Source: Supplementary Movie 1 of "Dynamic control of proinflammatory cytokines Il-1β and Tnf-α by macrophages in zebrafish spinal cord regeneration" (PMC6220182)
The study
The authors cut the spinal cord of anaesthetised zebrafish larvae at 3 days post-fertilisation, at the level of the 15th myotome, and test what different innate immune cells and their cytokines do during repair.

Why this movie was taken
It is part of the basic description of immune cells around the injury site. The larva is mpeg1:mCherry/mpx:GFP double transgenic; no drug treatment or mutation is mentioned. mpx:GFP marks neutrophils (GFP, presumably shown green). mpeg1:mCherry marks macrophages, and the paper notes that mpeg1 also labels microglia (mCherry, presumably shown magenta). The grey background appears to be transmitted light. It is one panel of live confocal imaging, probably a lateral view with rostral to the left, as in the paper's figures. The supplement gives 5 h of imaging from 24 h after the lesion, one image every 10 min; the file's 52 frames do not fit this, so the interval and total duration are uncertain. There is no scale bar or clock.

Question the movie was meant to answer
Where are the two labelled cell populations around the injury site, and how do their positions, shapes and numbers behave over time?

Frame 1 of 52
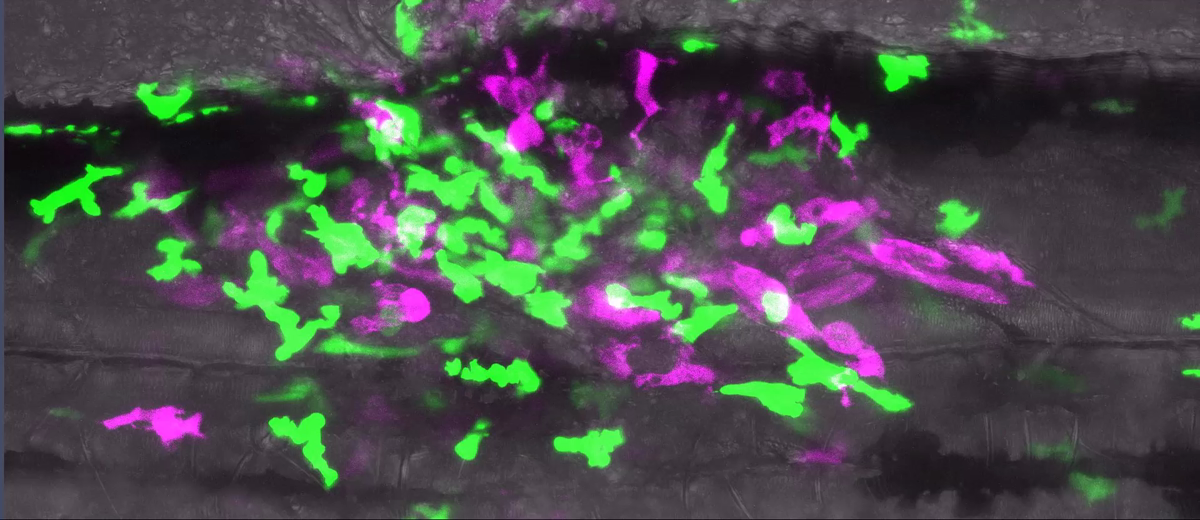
A cut larval zebrafish spinal cord is being cleared and repaired by two kinds of phagocyte while its severed axons have a chance to regrow across the gap. Neutrophils (mpx:GFP) follow damage signals and chemokines, crawl by pushing out lobes of actin, and in other zebrafish wounds arrive within hours and then die or leave. Macrophages (mpeg1:mCherry, a label shared with microglia) generally build up later, engulf debris and spent neutrophils, and help quiet inflammation. The movie tests how the two populations share the site, who moves and who stays.

At this stage, nominally a day after the lesion, inflammation is still well established. Neutrophils crowd the presumed lesion core, many with bent, lobed outlines typical of crawling cells, and thin out along the trunk on both sides. Macrophages intermingle with them and vary in form: branched cells dorsally, rounded ones in the core, and long ones lying obliquely in parallel on the probable caudal flank, perhaps guided by muscle fibres or a myoseptum. Several have dark, unlabelled hollows that may be phagocytic vacuoles. Where the two labels coincide, a macrophage may be holding or engulfing a neutrophil, but cells stacked in depth would look the same; only their later movement can help separate these.

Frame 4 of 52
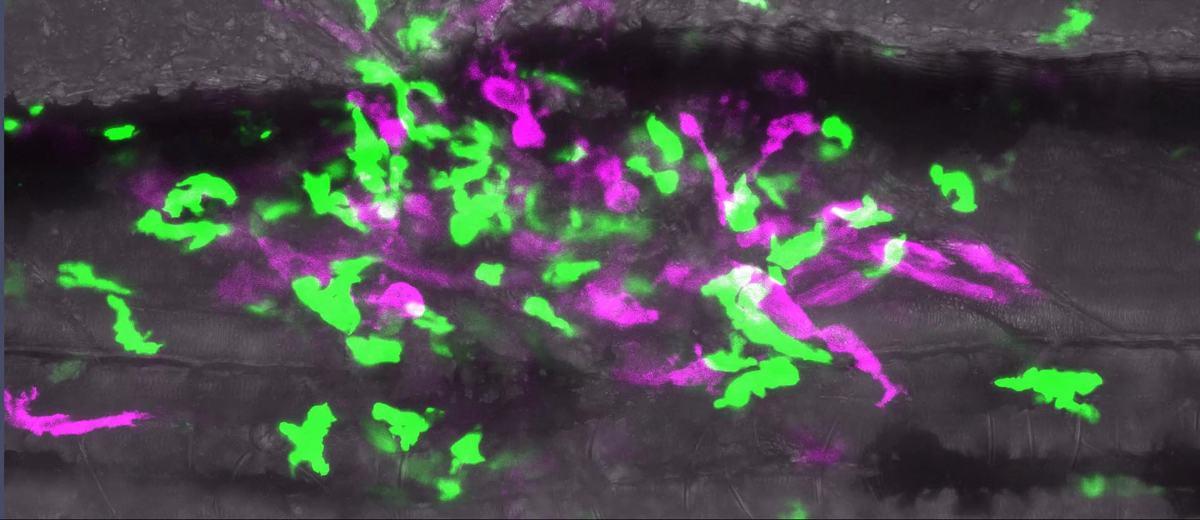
The two phagocytes are using the site differently: neutrophils patrol it while most macrophages hold their ground. Neutrophils rearrange so completely between successive frames that few can be traced, switching among lobed, ring-like and stretched outlines, as expected of fast amoeboid crawling driven by quickly remodelled actin. They remain gathered around the lesion, so individuals turn over without the group dispersing; some are probably arriving as others leave.

The parallel macrophages on the probable caudal flank and the round one in the core barely shift, perhaps held by adhesion or busy with debris. Not all are settled: a ventral macrophage outside the core elongates and crawls away, probably rostrally, while a dorsal one stretches a long process deeper, its tip reaching a neutrophil.

Most double-labelled patches change within a frame or two, favouring brief contact or overlap in depth over engulfment. The patch on the round macrophage, present in the last two frames, shrinks to its edge beside a neutrophil, so uptake is unproven there too.

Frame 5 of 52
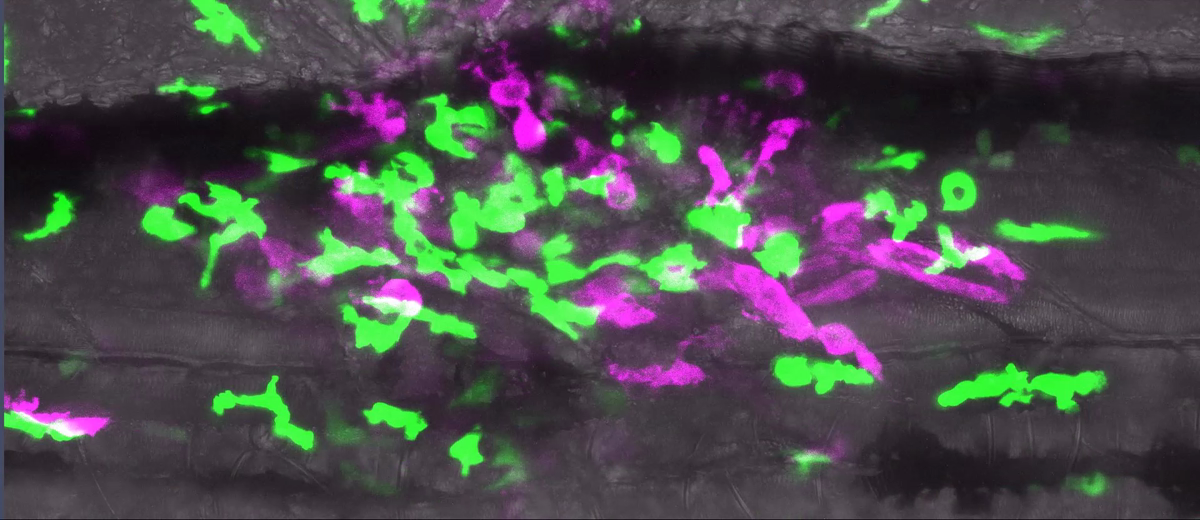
Neutrophils keep streaming through a largely stationary macrophage scaffold, and their passage now explains much of the double labelling. On the caudal flank, the large neutrophil mass over a long macrophage has gone, leaving that macrophage in place and apparently intact, as expected if the neutrophils had only crawled across it. On the round core macrophage, the small patch has become a band continuous with neutrophil signal beyond its edge, which favours a neutrophil pressing against or crossing it over a sealed phagosome.

Several neutrophils now lie end to end in an oblique chain through the core. They may be sharing a tissue track or relaying attractant, but one frame cannot separate this from chance alignment.

The dorsal macrophage that had stretched toward a neutrophil has shortened and thickened, its superficial end drawing inward while its deep end stays beside neutrophil signal. The ventral macrophage continues probably rostrally, now overlapped by a neutrophil.

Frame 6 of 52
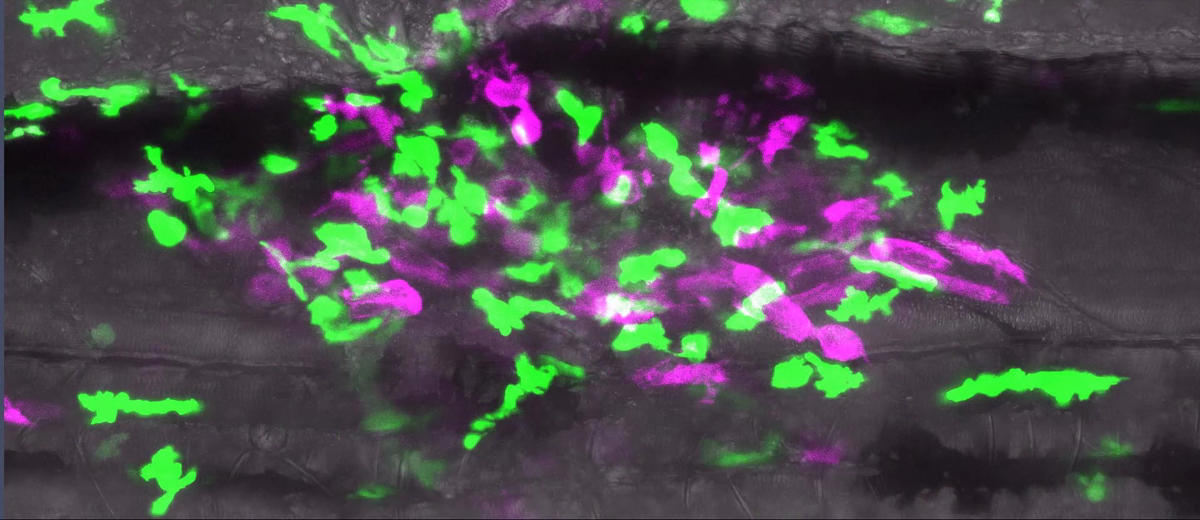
The neutrophil chain through the core has broken up within one interval, so it was a passing alignment rather than a stable file of cells. Shorter, lobed neutrophils now occupy the core, while more lie along the dorsal margin on the probable rostral side. These could be arriving, leaving or patrolling; one step cannot tell.

The round core macrophage has lost its double-labelled band and now has a smooth rounded end with streaky processes trailing probably rostrally. This weakens the case for engulfment: a neutrophil was more likely crossing it, and another now overlaps its edge. On the caudal flank, neutrophils again lie over long macrophages that have barely moved. A better candidate for uptake is the dorsal macrophage's deep bulb, where a small marginal patch has become a larger one within its outline, though a neutrophil above or below could look the same.

The migrating ventral macrophage has almost left the field without its overlapping neutrophil, so the two were not durably attached.

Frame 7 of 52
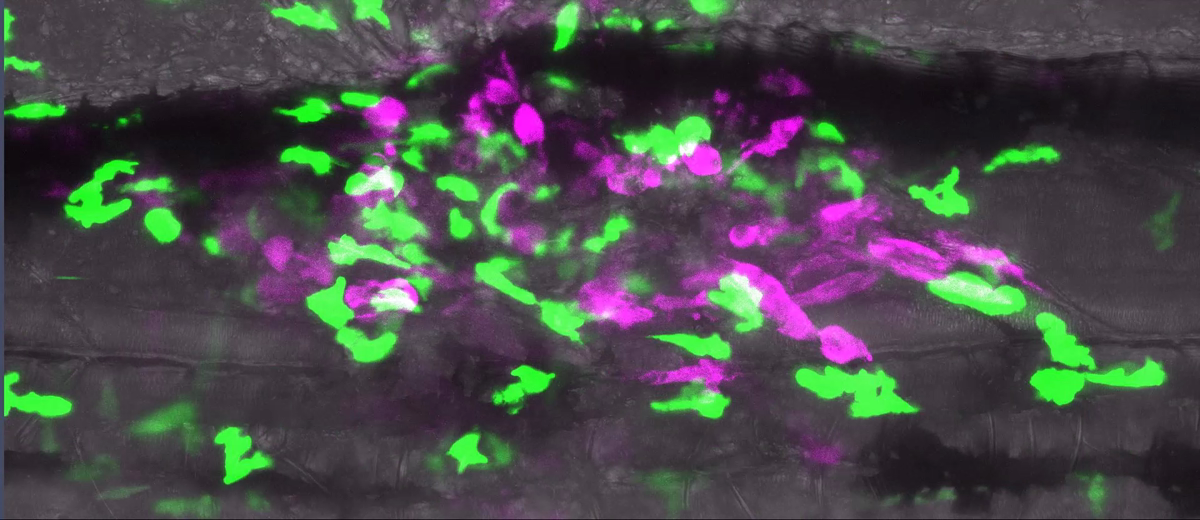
The best candidate for neutrophil uptake has not held up: the dorsal macrophage's deep bulb is still there, but its double-labelled patch has gone. Rapid digestion cannot be excluded, yet a neutrophil passing above or below fits better. The round core macrophage is overlapped again, this time across much of its body, so repeated neutrophil traffic over a settled cell remains the simplest reading.

On the caudal flank, the long macrophage and its bulbous neighbour hold position while the neutrophil band across the former gives way to a lobed neutrophil along its side, possibly the same cell lingering.

Smaller macrophages are more dynamic. Deep to the dorsal margin, a rod-like one is replaced by a rounded cell against a neutrophil cluster, probably the same cell contracting. Below it, neutrophil departure exposes a cup-shaped macrophage whose hollow lacks neutrophil label; it could be a vacuole or simply a curled cell edge.

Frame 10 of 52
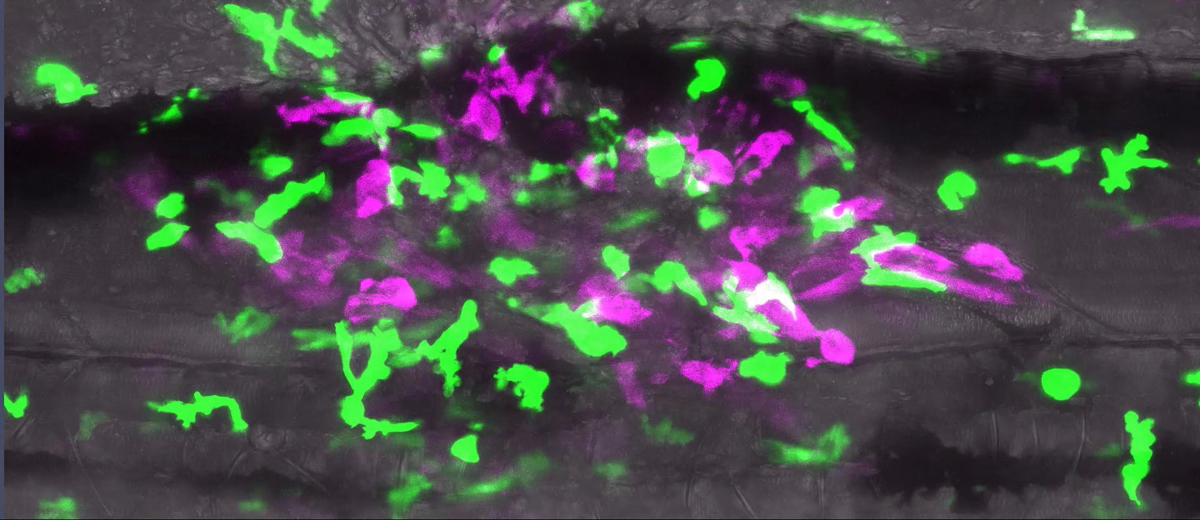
Neutrophils may have swarmed briefly in the rostral part of the core. A dense knot of closely packed cell bodies forms within one interval and has gone by the next, leaving scattered cells. In other wounds, neutrophils cluster by relaying attractants such as LTB4, though chance crowding through the depth of the tissue could look similar. By the end, several neutrophils ventral to the core have long, forked arms, probably from exploring competing paths through tight tissue.

The round core macrophage is cleared of neutrophil overlap, covered again from its ventral side, then cleared once more, with its rounded end and streaky processes still recognisable. This strengthens the case for passing traffic over engulfment. The long caudal-flank macrophage is also uncovered for two frames before being covered again, so the suggested lingering neutrophil probably left. Its neighbours keep neutrophil contact for longer: one lies along their ventral edge for several frames before forked neutrophil signal borders them, perhaps following their surfaces or the same muscle boundary.

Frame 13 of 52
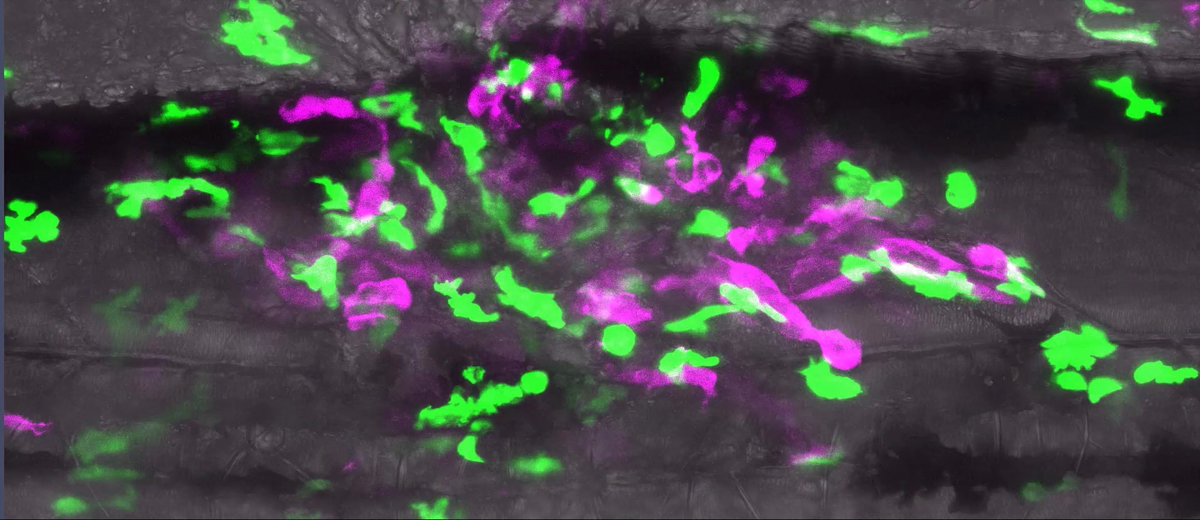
Neutrophil contact still leaves the round core macrophage largely unchanged: one neutrophil borders its rounded end, then one overlaps its ventral streaks, and both have gone by the end. The forked ventral neutrophils vanished within one interval, as expected if their arms were short-lived explorations.

Macrophages hold position but are not inert. A macrophage on the rostral side of the core, dorsal to the round one, tapers, then pinches into two lobes beneath a thin superficial process, while different neutrophils touch its deep end. In the caudal-dorsal core, a round macrophage gives way to a ring around an unlabelled hollow, perhaps a vacuole or curled edge. Between these two, at the dorsal margin, a branched macrophage cluster now contains several small neutrophil-labelled pieces. These are a better candidate for uptake of neutrophil fragments than whole-cell overlaps, but they need to persist.

Not every neutrophil roams: a round one dorsal to the caudal flank stays put throughout, either pausing or perhaps dying, while others gather farther caudally, outside the core.

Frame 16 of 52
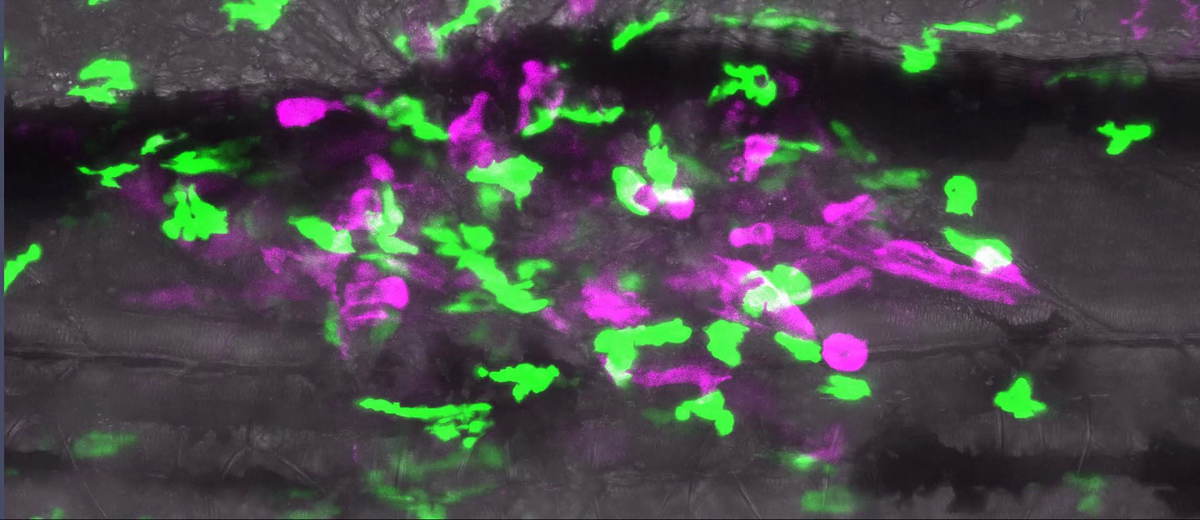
Contact between the two phagocytes can last, but it still does not establish engulfment. In the caudal-dorsal core, the ring-shaped macrophage loses its hollow, and compact macrophages there stay apposed to changing neutrophils for three frames. By the end one neutrophil curves around a small macrophage body, suggesting surface contact rather than uptake of that neutrophil.

The rostral dorsal cluster loses its small neutrophil-labelled pieces by the next frame, weakening the case for fragment uptake.

A round neutrophil in the ventral core holds still for three frames while a nearby macrophage stretches a process beside it and another neutrophil reaches it. An elongated, lobed neutrophil mass then replaces it, so the round cell may have resumed crawling or been covered. The round neutrophil above the caudal flank remains in place.

In the caudal core, an elongated macrophage's bulbous end becomes a separate-looking ball after a neutrophil crosses it. The connection may have retracted or thinned, or two overlapping macrophages may have become distinguishable.

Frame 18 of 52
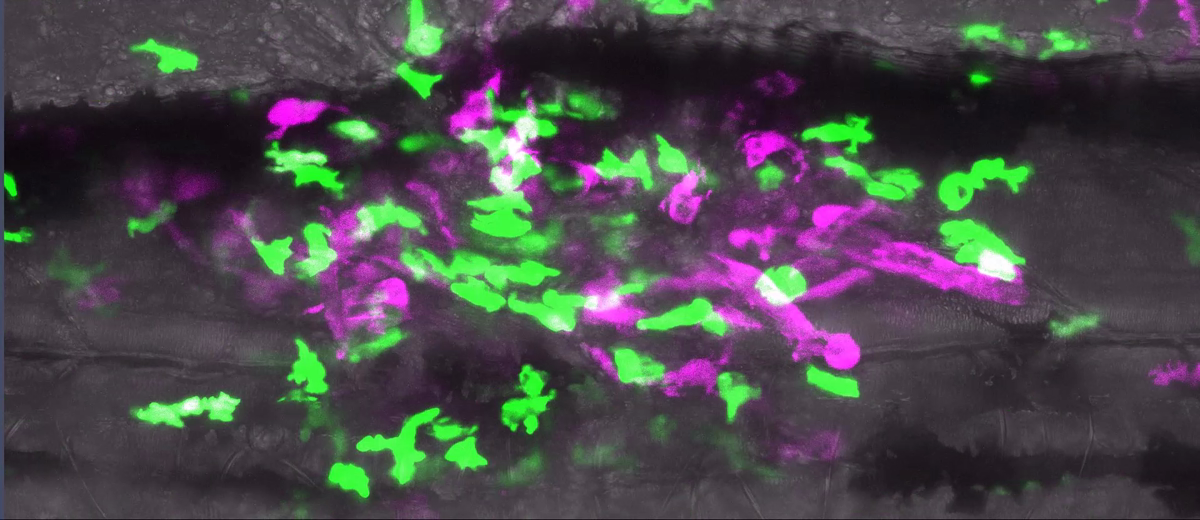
Neutrophils again line up obliquely through the core, passing from a crowded group to a row of elongated cells. A similar alignment appeared earlier, so a shared tissue path now looks somewhat more plausible than chance, although no individual can be followed along it.

In the caudal core, the separate-looking macrophage ball rejoins the elongated body. This fits one cell with a thin or flexible link, though two touching cells remain possible. On that body, a rounded neutrophil keeps its place for two frames, its double-labelled part bounded by the macrophage's edge. Its persistence suggests adhesion, or a dying cell being held, but overlap in depth would also produce that boundary.

The neutrophil curved around a small caudal-dorsal macrophage has gone, leaving a macrophage with hollows there, which supports surface contact. The long-stationary neutrophil above the caudal flank becomes ring-like beside a lobed extension; either it is resuming movement or another neutrophil has joined it. Farther rostral, a dorsal macrophage becomes extensively double-labelled within one interval, too recent to call uptake.

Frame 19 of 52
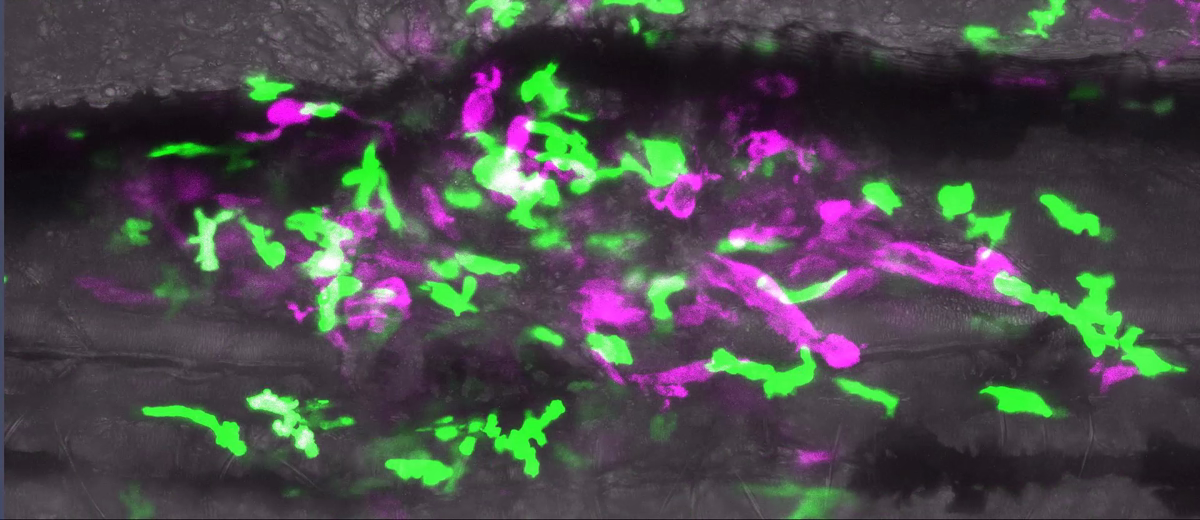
The second oblique neutrophil line has also dissolved within one interval, leaving only scattered cells in the mid-core. If a tissue track guides these cells, it does so only briefly. Neutrophils now crowd the dorsal core instead, where the recently double-labelled macrophage regains a clear superficial part above a neutrophil mass, so overlap fits better than uptake.

On the elongated caudal macrophage, a thin, curved neutrophil replaces the rounded one. It may be the same cell resuming its crawl, which weakens the idea of a dying neutrophil being held. Farther caudally, the neutrophil mass clears most of the long macrophage's end, and a branched train of neutrophils now runs from its tip away from the lesion, perhaps including those cells. The long-stationary neutrophil is round again beside a separate cell, suggesting that a neighbour had joined it.

The round core macrophage stays put, but its diffuse double label is now a compact oval within its rounded end: a possible phagosome only if it persists.

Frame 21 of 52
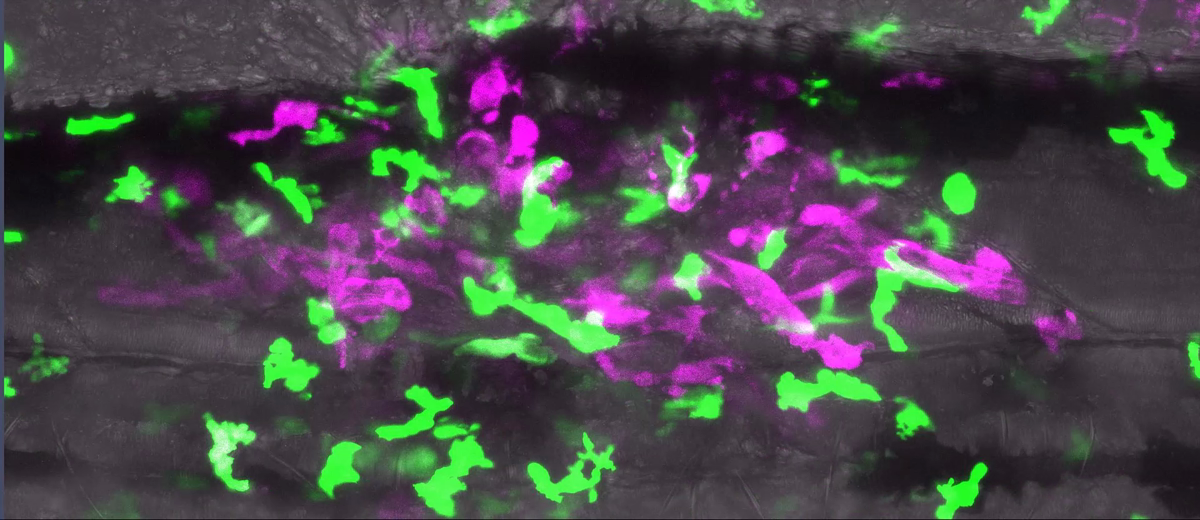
The possible phagosome in the round core macrophage did not persist. Its oval double label enlarges in the next frame as a second neutrophil lies beside the cell, then both are gone and the macrophage keeps its streaky form. A neutrophil crossing it explains this better than engulfment. The dorsal core neutrophil mass also disperses, after one more frame of heavy overlap, and uncovers intact macrophages, which further supports overlap there.

In the caudal-dorsal core, neutrophil signal enters the outline of the hollowed macrophage, and by the end a forked neutrophil lies across it. The fork extends beyond the macrophage, so contact is likelier than complete uptake. A nearby branched macrophage draws in its arms and becomes compact, showing that macrophages remodel without travelling.

The branched caudal neutrophil train breaks up, and another neutrophil bends across the long macrophage. Meanwhile the long-stationary neutrophil briefly looks ring-like, then becomes a smooth oval as neighbours come and go, so it is probably quiescent or dying, although it shows no fragmentation.

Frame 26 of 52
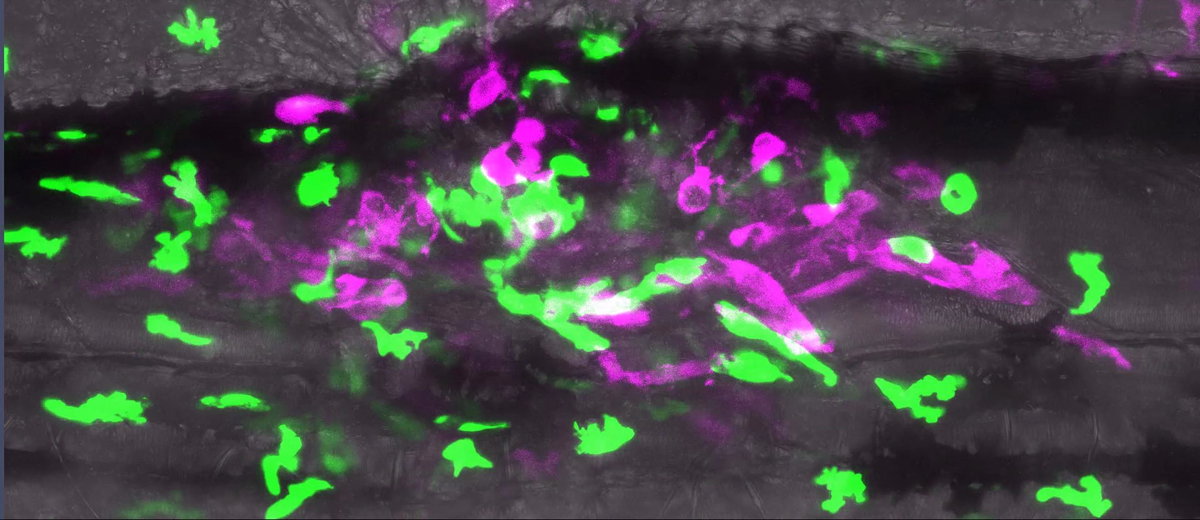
Neutrophils now build a cluster that lasts, unlike the earlier knot that dissolved within one interval. They gather around the dorsal core macrophages and stay for several frames, at one point nearly encircling a macrophage, then loosening slightly as its body is uncovered again. Repeated recruitment by a local attractant, perhaps LTB4 or signals from dying cells or macrophages, would explain this better than chance crowding, although individual neutrophils still cannot be followed.

The strongest candidate for uptake so far is on the long caudal macrophage: an elongated neutrophil there becomes a smooth oval that stays within the macrophage's outline for the last four frames while others move past. Engulfment or a rounded neutrophil held on the surface would both fit.

The forked neutrophil leaves the hollowed caudal-dorsal macrophage, confirming contact without complete uptake. Beyond the long macrophage's tip, a small macrophage stretches and moves caudally, so some macrophages are leaving the flank. The long-stationary neutrophil stays put, ending ring-like around an unlabelled hollow, possibly a vacuole.

